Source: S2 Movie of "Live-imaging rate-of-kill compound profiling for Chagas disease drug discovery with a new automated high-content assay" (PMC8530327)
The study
The authors set up a live-imaging assay that follows the same Trypanosoma cruzi-infected host cells over several days, to measure how compounds act on the intracellular parasites over time.

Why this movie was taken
It is one of the examples with clinical compounds; here infected cells are kept in 16 µM nifurtimox, a drug used for Chagas disease. Host cells are H9C2 cardiomyocytes with nucleus-restricted eGFP (nuclei green; faint eGFP in the cytoplasm). Parasites are T. cruzi Silvio X10/7 expressing E2-Crimson (red). Cells were infected for 24 h, washed, incubated 6 h more, then plated into wells already containing compound. Single panel, widefield fluorescence, 20x objective, one field of 0.40 x 0.34 mm; scale bar 100 µm. The printed clock runs from day 0, 0:00 to day 4, 10:00 (106 h), about 2 h per frame judging by the frame count, although the methods give 3 h. The exact delay between plating and clock zero is not stated.

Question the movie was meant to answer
What happens to the intracellular parasites and to their host cells over time in nifurtimox, and does it differ from cell to cell?

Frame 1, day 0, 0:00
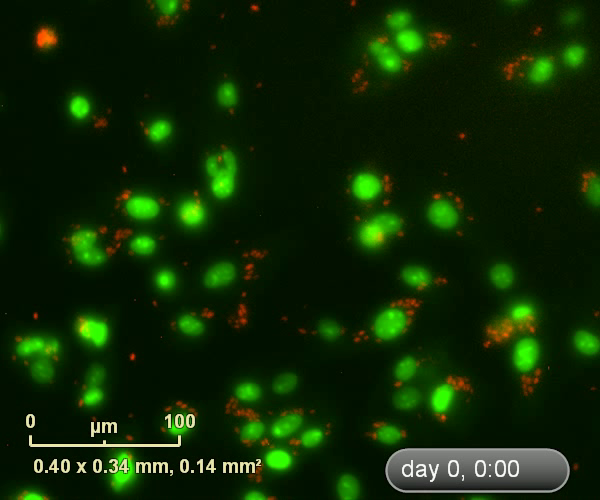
Trypanosoma cruzi is living inside heart-derived H9C2 cells, as amastigotes, the form that normally divides free in the host cytoplasm. In untreated infections, trypomastigotes enter, escape their vacuole, round up into amastigotes and, after a lag, divide by binary fission for several days; they then turn back into motile trypomastigotes and burst the cell. Nifurtimox is a prodrug that a parasite nitroreductase, lacking in mammalian cells, reduces to toxic products, so the experiment asks how fast each cell's parasites stop dividing and disappear, and whether the host survives.

Infection is already established, as expected at least 30 h after parasites were added. E2-Crimson marks small dots clustered beside many eGFP nuclei, fitting amastigotes in the perinuclear cytoplasm. Load is uneven: some nuclei have no parasites nearby, others a few, and some roughly a dozen or more, probably reflecting different numbers of entries and perhaps early divisions. Because cell borders are invisible, clusters between nuclei cannot be assigned confidently. Most nuclei are smooth ovals, while some are lobed or clustered, and a few compact, bright ones may belong to cells still spreading after replating or already stressed. Isolated dots may be extracellular parasites or remnants. One frame cannot show any drug effect, and fluorescence alone does not prove viability.

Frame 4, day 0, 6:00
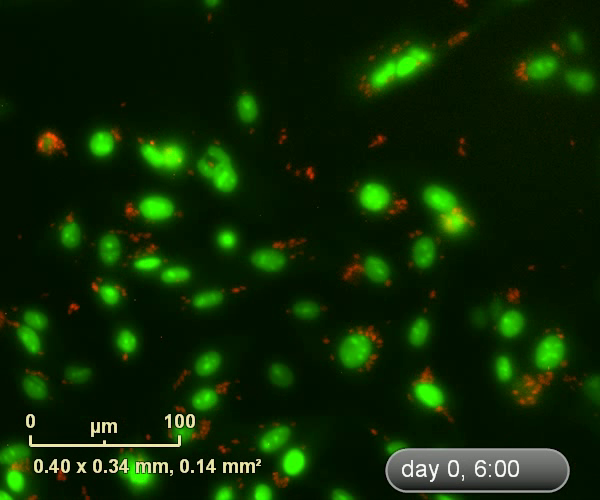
The host cells are spreading and crawling after replating, carrying their parasites with them, while nifurtimox has not yet visibly cleared the infection. Many nuclei have shifted and become more elongated, and amastigote clusters rearrange beside them, as around the large nucleus near the centre, fitting parasites held in a moving, reshaping cytoplasm. Some lobed or clustered nuclei in the earlier note were overlapping cells: at least one has separated into two ovals, though a ring-shaped one persists. Another bright compact body has resolved into two nuclei, either by division or by overlapping cells parting, with parasites mostly beside one.

The densely parasitized body moved tens of micrometres within two hours, then stayed put and loosened into separate dots around weak eGFP. It is probably a barely attached, rounded host cell, now spreading or breaking down.

Overall E2-Crimson is flat, at about 95% of its starting area. In the untreated field of the same study it has already risen by roughly 45%, so growth may be held back from the start, although two single fields over six hours cannot settle this.

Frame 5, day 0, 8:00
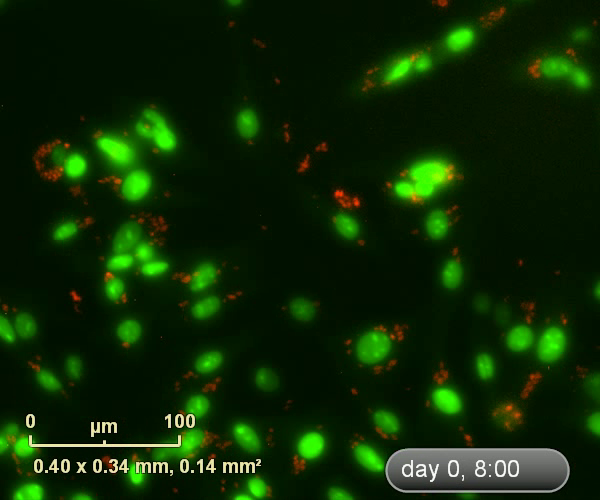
The host cells are still migrating and reshaping, and this redistributes their amastigotes far faster than nifurtimox is changing parasite load. The clearest case is a compact, heavily infected cell at the edge of the group. Its parasites have opened from a tight ball into a broad arc of separate dots beside a faint nucleus, fitting a rounded cell that has attached and flattened. The apparent gain in parasites is probably unpacking, since stacked amastigotes are hard to count in widefield.

The ring-shaped nucleus has travelled about 50 µm with its form intact and an E2-Crimson dot still in its gap. That favours a genuinely misshapen nucleus, possibly with an adherent neighbour, over a passing overlap.

The weak-eGFP body beside two infected nuclei seems to have shifted about 20 µm and become compact again, leaving a strand of parasites behind. This weakens the idea that it was steadily spreading, but its viability is unresolved. E2-Crimson area remains close to its starting value, while in the untreated field it is up by about 70%, so nifurtimox is probably restraining multiplication before any clearance shows.

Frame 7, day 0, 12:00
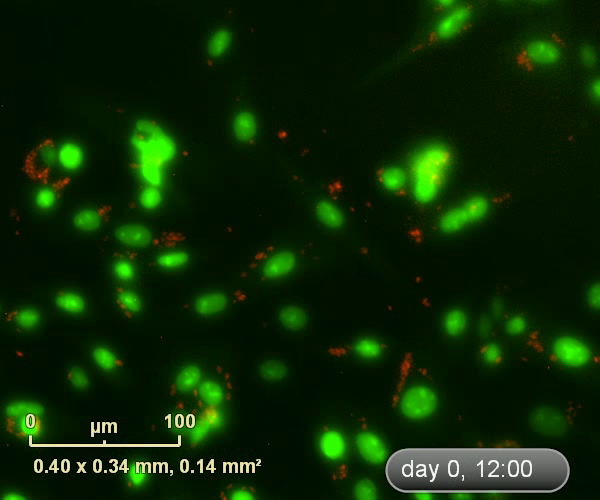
The infected host cells still behave as living, motile cells 12 h into the recording, and one has probably divided, while the amount of E2-Crimson in view has begun to fall. On the right side of the group, an infected nucleus became hazy with E2-Crimson dots over it at 10:00, as when a cell rounds up and its nuclear envelope opens; two smaller nuclei about 25 µm apart now lie there, with parasites near both. Mitosis would share out amastigotes and lower the load per cell without killing any, although arriving neighbours could look similar.

The parasites in the edge cell drew into a ball, then reopened into an arc, supporting packing rather than growth. Around the large speckled nucleus, scattered parasites now form mainly one strand. Two clusters far from any nucleus have also shifted, which suggests that some of the isolated dots ride in stretched host cytoplasm.

The weak-eGFP body is no longer traceable and may lie under the clock. E2-Crimson area is now about 60% of its starting value, mostly lost since 8:00, whereas it has doubled in the untreated field. Normal lag therefore no longer explains the lack of growth. Tight packing, dimming and cells leaving view contribute to the fall, so early parasite breakdown is likely but not yet proved.

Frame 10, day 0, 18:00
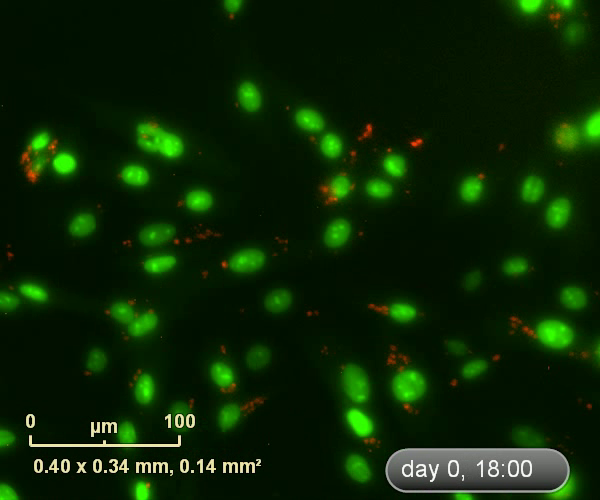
The host cells are opening out from clumps into a flatter, more dispersed layer while they lose parasites, so many are still attached and motile after about 18 h of recorded drug exposure. The dense group right of centre loosens first, exposing a small nucleus ringed with amastigotes, and then resolves into separate oval nuclei; the infected clump near the scale bar also parts into individual cells. This is probably delayed spreading after replating. Some overlapping nuclei must simply have been uncovered, so more visible ovals need not mean more cells.

E2-Crimson area has fallen to about half its starting value, and the share of nuclei with a large cluster close by has dropped from about half to a fifth. In the untreated field the area has more than tripled. This is no longer lag: nifurtimox probably stops division and some amastigotes are already being broken down. The loss is uneven. The amastigotes beside the large speckled nucleus go from strand to ball to loose cluster with a similar apparent load. The putative daughter nuclei have moved about 70 µm apart, with parasites now mainly beside one, consistent with unequal inheritance if they are sisters.

A hazy body carrying both eGFP and E2-Crimson has entered at the right edge, possibly a rounded mitotic or stressed host cell.

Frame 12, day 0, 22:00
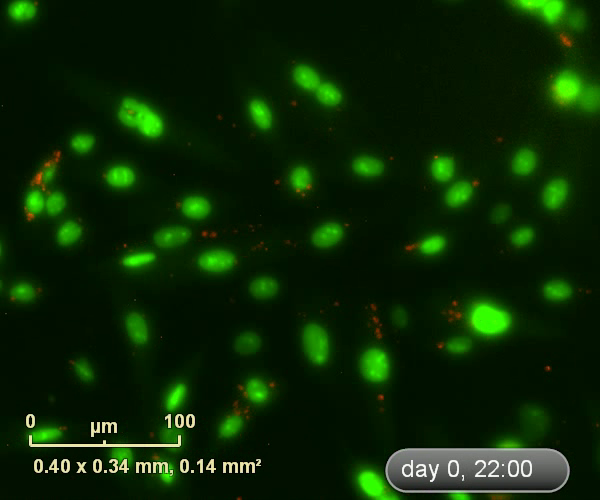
Parasite loss has become plain, though uneven: E2-Crimson area is now under a quarter of its starting value, and right of centre several host cells lose most of theirs while others keep their load. A cluster beside one nucleus is still compact at 20:00, yet only a dot or so remains there at 22:00, and a neighbouring nucleus that had about a dozen parasites now has a few. Nifurtimox damage followed by parasite breakdown fits. Spreading out, overlap with nuclei or loss of focus could hide amastigotes in any one cell, but the nuclei stay sharp and the fall runs across the field. The edge cell's parasites instead stretch from ring to strand, still numerous.

Host cells remain active. Beside that strand, a compact bright nucleus is replaced by two smaller ones, probably a division. On the right, a bright nucleus near an infected one seems to merge with it by 22:00, most simply cells overlapping. The hazy body stays rounded for four hours without clear daughters, which weakens mitosis and favours stress or loose attachment.

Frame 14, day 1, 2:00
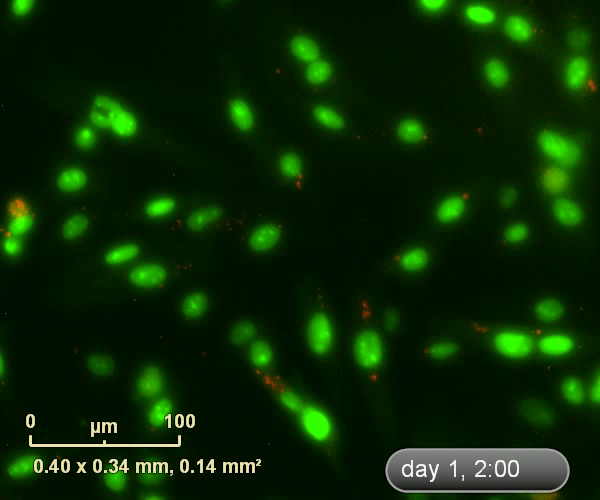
Most of the infection is now fading, in cells that were heavily infected as well as in lightly infected ones, with a few exceptions that keep their parasites. Right of centre, one cell's short E2-Crimson tail shortens to a couple of dots and then about one beside a well-shaped nucleus. The scattered parasites in the middle of the group also look sparser. About four nuclei in ten still have E2-Crimson close by, against nearly nine in ten at the start, and only about one in ten has a large cluster. This fits nifurtimox-damaged amastigotes being broken down, although dimming or defocus remains possible in single cells. In contrast, the edge cell's parasites gather from a strand into a tight ball, and those above the large speckled nucleus draw into a short clump, so neither shows convincing clearance or growth.

The host cells keep migrating. The bright merged nucleus has parted into two ovals, supporting overlap. Near the scale bar, infected cells meet and parasites string out between nuclei, so ownership is uncertain there. The hazy body, probably the same one, has moved among other cells with diffuse eGFP and E2-Crimson, fitting a loose, dying cell or debris rather than mitosis.

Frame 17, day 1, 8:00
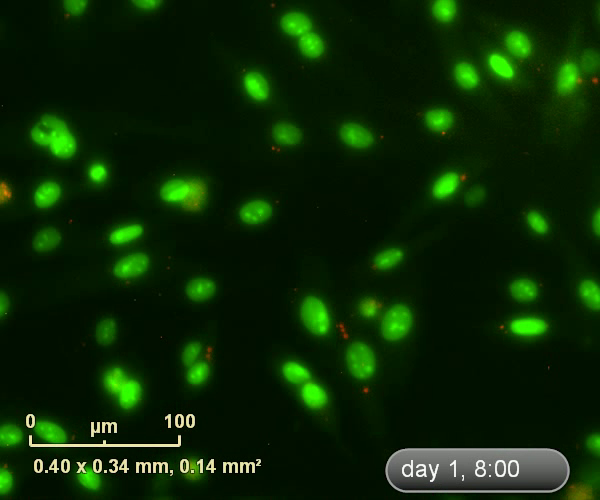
Total E2-Crimson in view has fallen to about a tenth of its starting area, mainly through loss inside cells that stay, but host behaviour accounts for part of the change: infected cells are rounding up or leaving. The edge cell carries its parasite ball half out of view, so that drop is not clearance. In the left-hand group, a dim nucleus amid scattered amastigotes stays oval until 6:00. By 8:00 nucleus and dots are gone, and a hazy body containing eGFP and E2-Crimson lies about 20 µm away, probably the same cell rounded up, with nuclear eGFP released by mitosis or death. If so, such bodies can be whole infected host cells rather than debris.

Other cells remain healthy enough to travel. A large nucleus crosses about 80 µm in four hours with parasites ahead of it, then stops beside the large speckled nucleus, whose neighbouring parasites remain as separate dots. In the upper centre, a cell keeps its small cluster until 6:00 but shows about two dots at 8:00. Parasite breakdown under nifurtimox fits, although defocus could contribute. No cell shows clear parasite growth.

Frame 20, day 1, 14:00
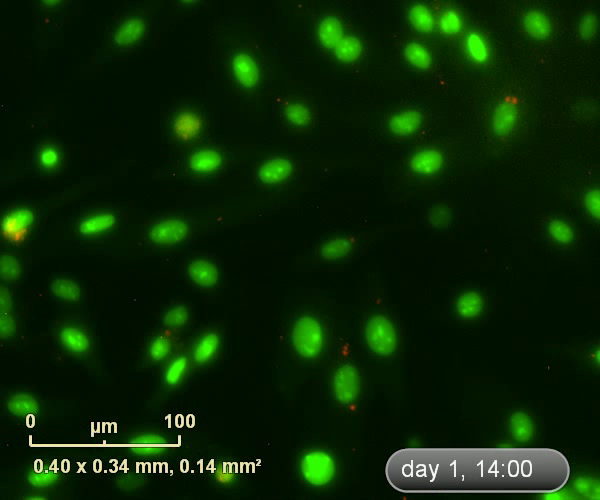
The infection is still thinning cell by cell, without visible damage to most hosts. Beside two neighbouring nuclei in the left-hand group, a clump of three or four amastigotes shrinks step by step to one faint patch, while both nuclei stay smooth and move apart. Right of centre, a nucleus loses its single E2-Crimson dot by 10:00, and it does not return. This fits breakdown of nifurtimox-damaged parasites inside surviving hosts, although defocus can still hide dim ones.

Other amastigotes persist. The upper-centre cell keeps its two dots, those above the large speckled nucleus change from a string to a short clump, perhaps slightly fewer, and the upper-right cell's parasites gather above its nucleus.

The hazy body stays rounded for six more hours without producing daughters, so a dying or loosely attached infected cell is likelier than mitosis. A smaller such body disappears between 10:00 and 12:00, probably by detaching or disintegrating. The edge cell's dense parasite ball stays at the left margin of the field, and a bright nucleus comes to lie over it; contact or overlap with a neighbour is likelier than new infection.

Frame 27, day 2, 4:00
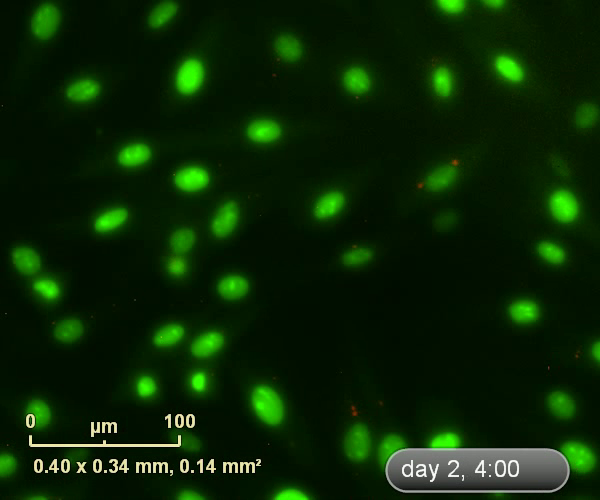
Most host cells now look free of parasites by day 2, 4:00, and they keep behaving like healthy cells, so infection is fading faster than the monolayer. In the left-hand group, the faint patch between two neighbouring nuclei is gone by 18:00, while both cells travel on together. The upper-centre cell's two dots dwindle to about one faint one. This fits slow breakdown of nifurtimox-damaged amastigotes.

Loss of whole cells also contributes: the hazy body vanishes between 16:00 and 18:00, probably by detaching or disintegrating. The edge cell's dense parasite ball is gone by 16:00, leaving faint dots. Two hours is abrupt for breakdown, so its cell may have detached or crossed the edge; the nucleus beside it looks intact, supporting overlap rather than new infection.

A small residue persists. The upper-right cell's dots part to opposite ends of its nucleus without multiplying, and the large speckled nucleus keeps its clump. These may be arrested survivors or dead parasites retaining E2-Crimson.

Near the scale bar, one large bright nucleus is replaced by two small ones, probably a host division.

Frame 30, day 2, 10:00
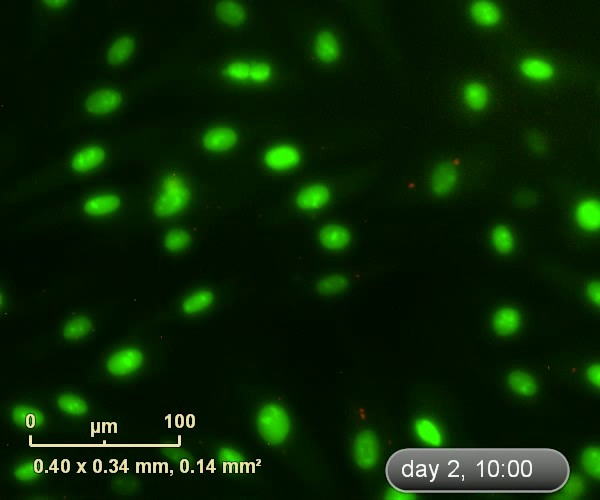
The host cells keep dividing and migrating while a small parasite remnant neither grows nor quickly disappears. The two small nuclei near the scale bar enlarge into ordinary ovals and move from about 35 to 110 µm apart, strengthening the case for division. In the upper-left group, a large bright nucleus apparently moves and becomes a compact bright mass within eGFP haze at 8:00. By 10:00, two similar small nuclei abut there, probably another division, though overlapping cells remain possible.

Parasite loss has slowed where E2-Crimson remains. The upper-right cell keeps two dots, one now farther from its nucleus, and the large speckled nucleus keeps its short clump. Arrested amastigotes or dead ones with stable fluorophore would both fit.

In the left-hand group, a small hazy body passes from beside one nucleus to another and then lies over its far end. It is probably a loosely held cell or remnant carried by neighbours, possibly engulfed; those neighbours' nuclei remain smooth.

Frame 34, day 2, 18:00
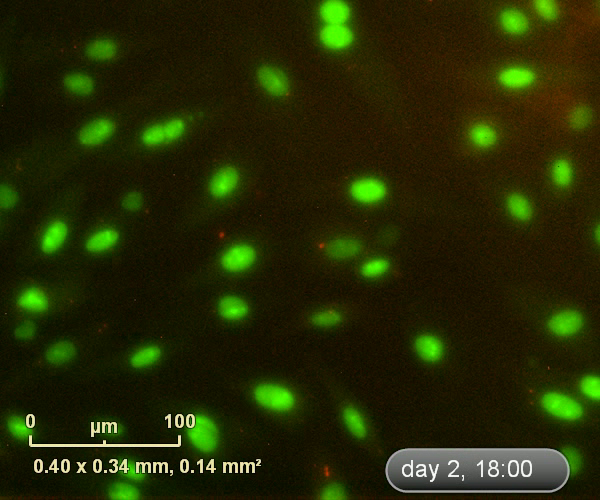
The remaining amastigotes are still dwindling without sign of regrowth, while their hosts keep moving. The upper-right cell loses one of its two E2-Crimson dots by 12:00. It then migrates about 80 µm over the whole interval, ending near the centre with a single dot beside its intact, dim nucleus. Breakdown of a nifurtimox-damaged parasite fits, although defocus cannot be excluded. The large speckled nucleus travels with its short clump, which still does not grow, so persistence remains compatible with either arrest or stable fluorophore in dead parasites. The E2-Crimson background jumps at 18:00, strongest toward the upper right. The untreated and benznidazole fields jump at the same clock time, so this is a change in imaging rather than parasite release, and a newly visible dot is not evidence of replication.

One host shows a different outcome. The two small nuclei in the upper-left group stay abutted for eight hours, with tiny eGFP bodies resembling micronuclei nearby. This revises the earlier reading of ordinary division: faulty chromosome segregation and failed cytokinesis are likelier, but a drug cause cannot be assigned.

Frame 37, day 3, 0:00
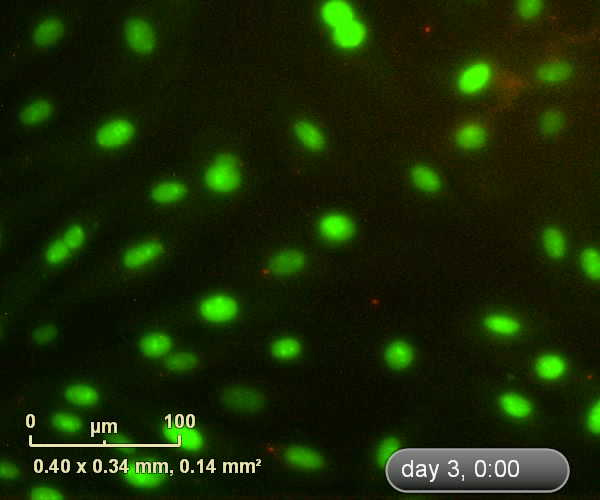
The infection is down to a few residual dots that ride with motile host cells and do not multiply. The dim nucleus near the centre keeps its E2-Crimson dot as it moves left, while the clump in the lower centre shrinks to about one dot with a faint neighbour beside its intact nucleus. This fits continued breakdown of nifurtimox-damaged amastigotes, though focus could contribute. Isolated dots appear and shift between frames, so they may be loose remnants rather than new infections.

The abutted nuclei in the upper-left group probably travel about 100 µm together, mostly between 20:00 and 22:00. That supports a single binucleate cell that remains motile despite faulty division. Another dim nucleus approaches a bright one and then overlaps it, mimicking division.

The haze at upper right now resolves into a branched patch between nuclei, within the raised imaging background. The patch was not visible before that background rose, so it cannot be dated. Autofluorescent or out-of-focus debris, or a spread cell holding fluorophore from degraded parasites, are all possible; it is not evidence of growth.

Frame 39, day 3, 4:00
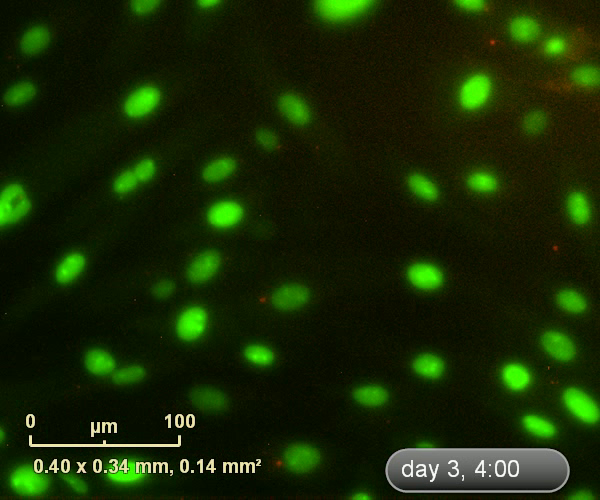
The last E2-Crimson remnants persist without multiplying, while the host layer stays motile and shows no sign of new infection. The dim nucleus near the centre travels about 20 µm with its single dot still at the same end, and the lower-centre nucleus keeps its dot too. This steadiness after earlier losses fits either a non-dividing amastigote or a dead one whose fluorophore resists degradation. Two dots away from nuclei shift by tens of micrometres, so they are probably loose remnants or carried in thin cytoplasm.

The haze at upper right changes from a patch to a long streak and shifts toward the right edge. It is therefore a moving structure rather than static background, such as a spread cell or floating debris, but whether it holds parasite fluorophore is unknown.

The abutted nuclei migrate together for about 65 µm, further supporting one binucleate cell. The dim and bright nuclei that had overlapped part, confirming passing neighbours. A nucleus with a central hole enters at the left edge. The ring-shaped nucleus of day 0 went out over that edge on day 1 and a similar one touched it on day 2 at 16:00, so it is probably the same cell, although its path is broken.

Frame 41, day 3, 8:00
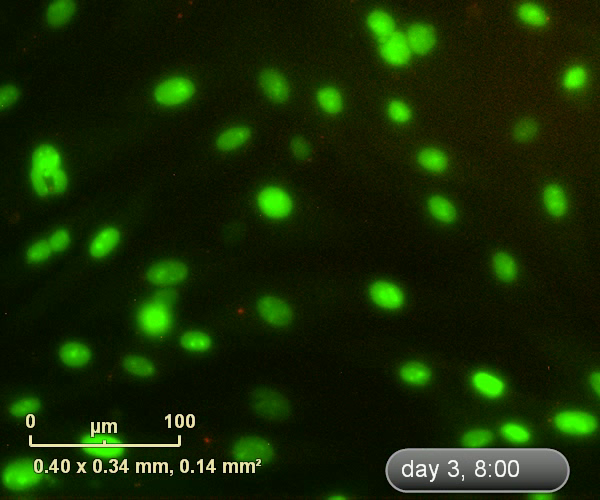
The host cells are still dividing while the parasite remnant stays non-growing. In the upper right, one bright nucleus is replaced at 6:00 by two small, brilliant nuclei about 23 µm apart in eGFP haze, as expected when a rounded cell finishes mitosis. By 8:00 the daughters have dispersed too far to pair confidently. At the top edge, a hazy bright mass at 4:00 is followed at 6:00 by two abutted round nuclei and a third about 40 µm away; by 8:00 all three touch. A neighbour joining a binucleate cell, or a division into three nuclei that failed to separate, would both fit.

The dim nucleus near the centre and the lower-centre nucleus both travel left with a single E2-Crimson dot ahead. The lower dot's separation from its nucleus doubles to about 30 µm, so stretched cytoplasm probably carries it. Two isolated dots shift by tens of micrometres, then vanish along with the upper-right streak; departure or defocus is as likely as breakdown.

The ring-shaped nucleus moves with an attached lobe, suggesting one misshapen, multilobed nucleus or a closely adherent neighbour. The abutted nuclei travel together again, mostly after 6:00. In the left-hand group, a bright nucleus turns round and hazy, possibly entering mitosis or lifting off.

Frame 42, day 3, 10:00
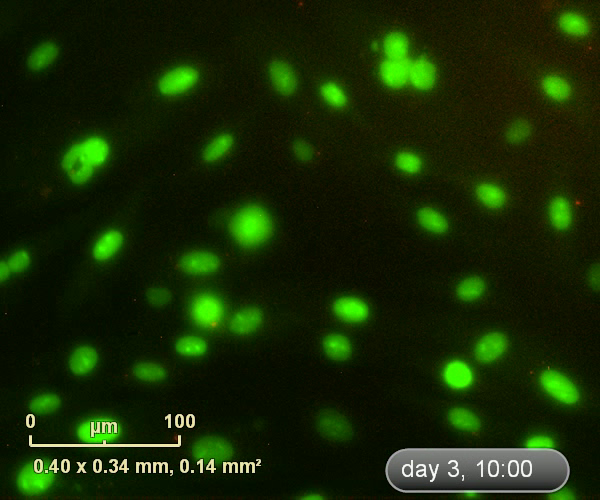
A second host cell has now rounded up while the parasite remnant still does not grow. The bright, sharp nucleus above the centre becomes a larger, hazy sphere, fitting a cell lifting off its substrate before mitosis or through stress; eGFP alone cannot separate these. The cell that rounded earlier in the left-hand group shows no daughters. It has shifted about 35 µm, uncovering a separate dim nucleus, so loose attachment above neighbours now looks likelier, though delayed mitosis remains possible. At lower right, a bright oval nucleus probably moved slightly and became compact and round but stayed sharp, perhaps early chromatin condensation.

The dim nucleus near the centre moves left with its E2-Crimson dot still about 20 µm ahead. The dot now overlaps the rounded cell's rim, most simply by superposition rather than transfer or new infection.

The abutted pair first seen on day 2 reaches the left edge and is passing out of view. The ring-shaped nucleus travels and turns with its lobe. The three clustered nuclei at the top shift together beside a small eGFP body. The body hints at missegregated chromatin and so at a multinucleate cell, but one of the three was apart four hours earlier, so tightly adherent neighbours remain possible.

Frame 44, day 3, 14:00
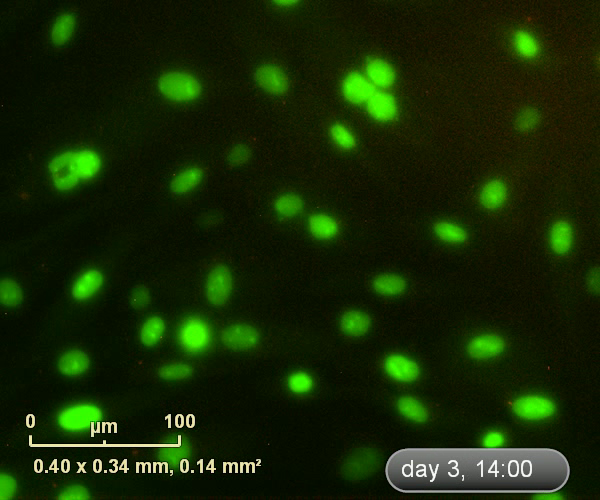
The host cells are still completing division late in nifurtimox, while the last parasites do not expand. The compact, sharp nucleus at lower right is replaced at 12:00 by two small, bright nuclei about 55 µm apart on either side of its position; by 14:00 they are about 135 µm apart. This supports the earlier suggestion of chromatin condensation before mitosis.

The hazy sphere above the centre has probably divided too, with a different ending. At 12:00 two compact nuclei of nearly equal size and eGFP content lie about 50 µm apart, each trailing cytoplasmic eGFP on its outer side, as in late cytokinesis. By 14:00 they have come back to about 26 µm apart, and one has a small eGFP body beside it. Sisters still joined by cytoplasm would do this, though a neighbour replacing one of them is not excluded. The left-hand rounded cell remains spherical without daughters, favouring loose attachment or stress.

The abutted pair from day 2 is gone past the left edge. The E2-Crimson dot overlying the rounded cell is no longer distinguishable at 14:00; breakdown or masking by eGFP could explain it. The remnant near the scale bar is at most one faint dot. The three clustered nuclei move and turn together, strengthening the multinucleate interpretation.

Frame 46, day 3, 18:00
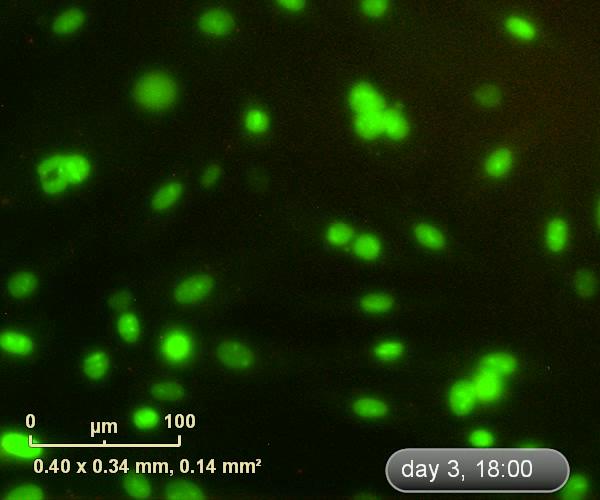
A second host cell now appears to have ended mitosis with two nuclei, while the layer stays motile, several cells round up and no amastigote cluster has regrown. The two nuclei above the centre that came from the sphere at 12:00 touch by 16:00 and are still together at 18:00 with a small eGFP body between them. Failed cytokinesis with a missegregated chromosome would give this, as in the pair seen on day 2; an adherent neighbour is less likely.

The two presumed daughters from the lower-right division at 12:00 behave differently: one nucleus travels about 105 µm over four hours to reach the scale bar, whereas the other shifts only about 10 µm. A fresh mitosis therefore has not stopped the first from crawling.

At lower right, a bright oval nucleus moves about 50 µm by 16:00 and becomes compact, then hazy between two neighbours at 18:00. At upper left, another oval becomes a large hazy sphere. Mitotic rounding or stress-related detachment could explain both; neither shows daughters yet. The left-hand rounded cell still has none, further weakening mitosis there.

The lower-right trio assembled from separate cells, so clustering alone does not prove multinucleation. The top trio has stayed together longer, which keeps that reading plausible. Only faint, scattered E2-Crimson specks remain, consistent with residual material or rare non-growing parasites.

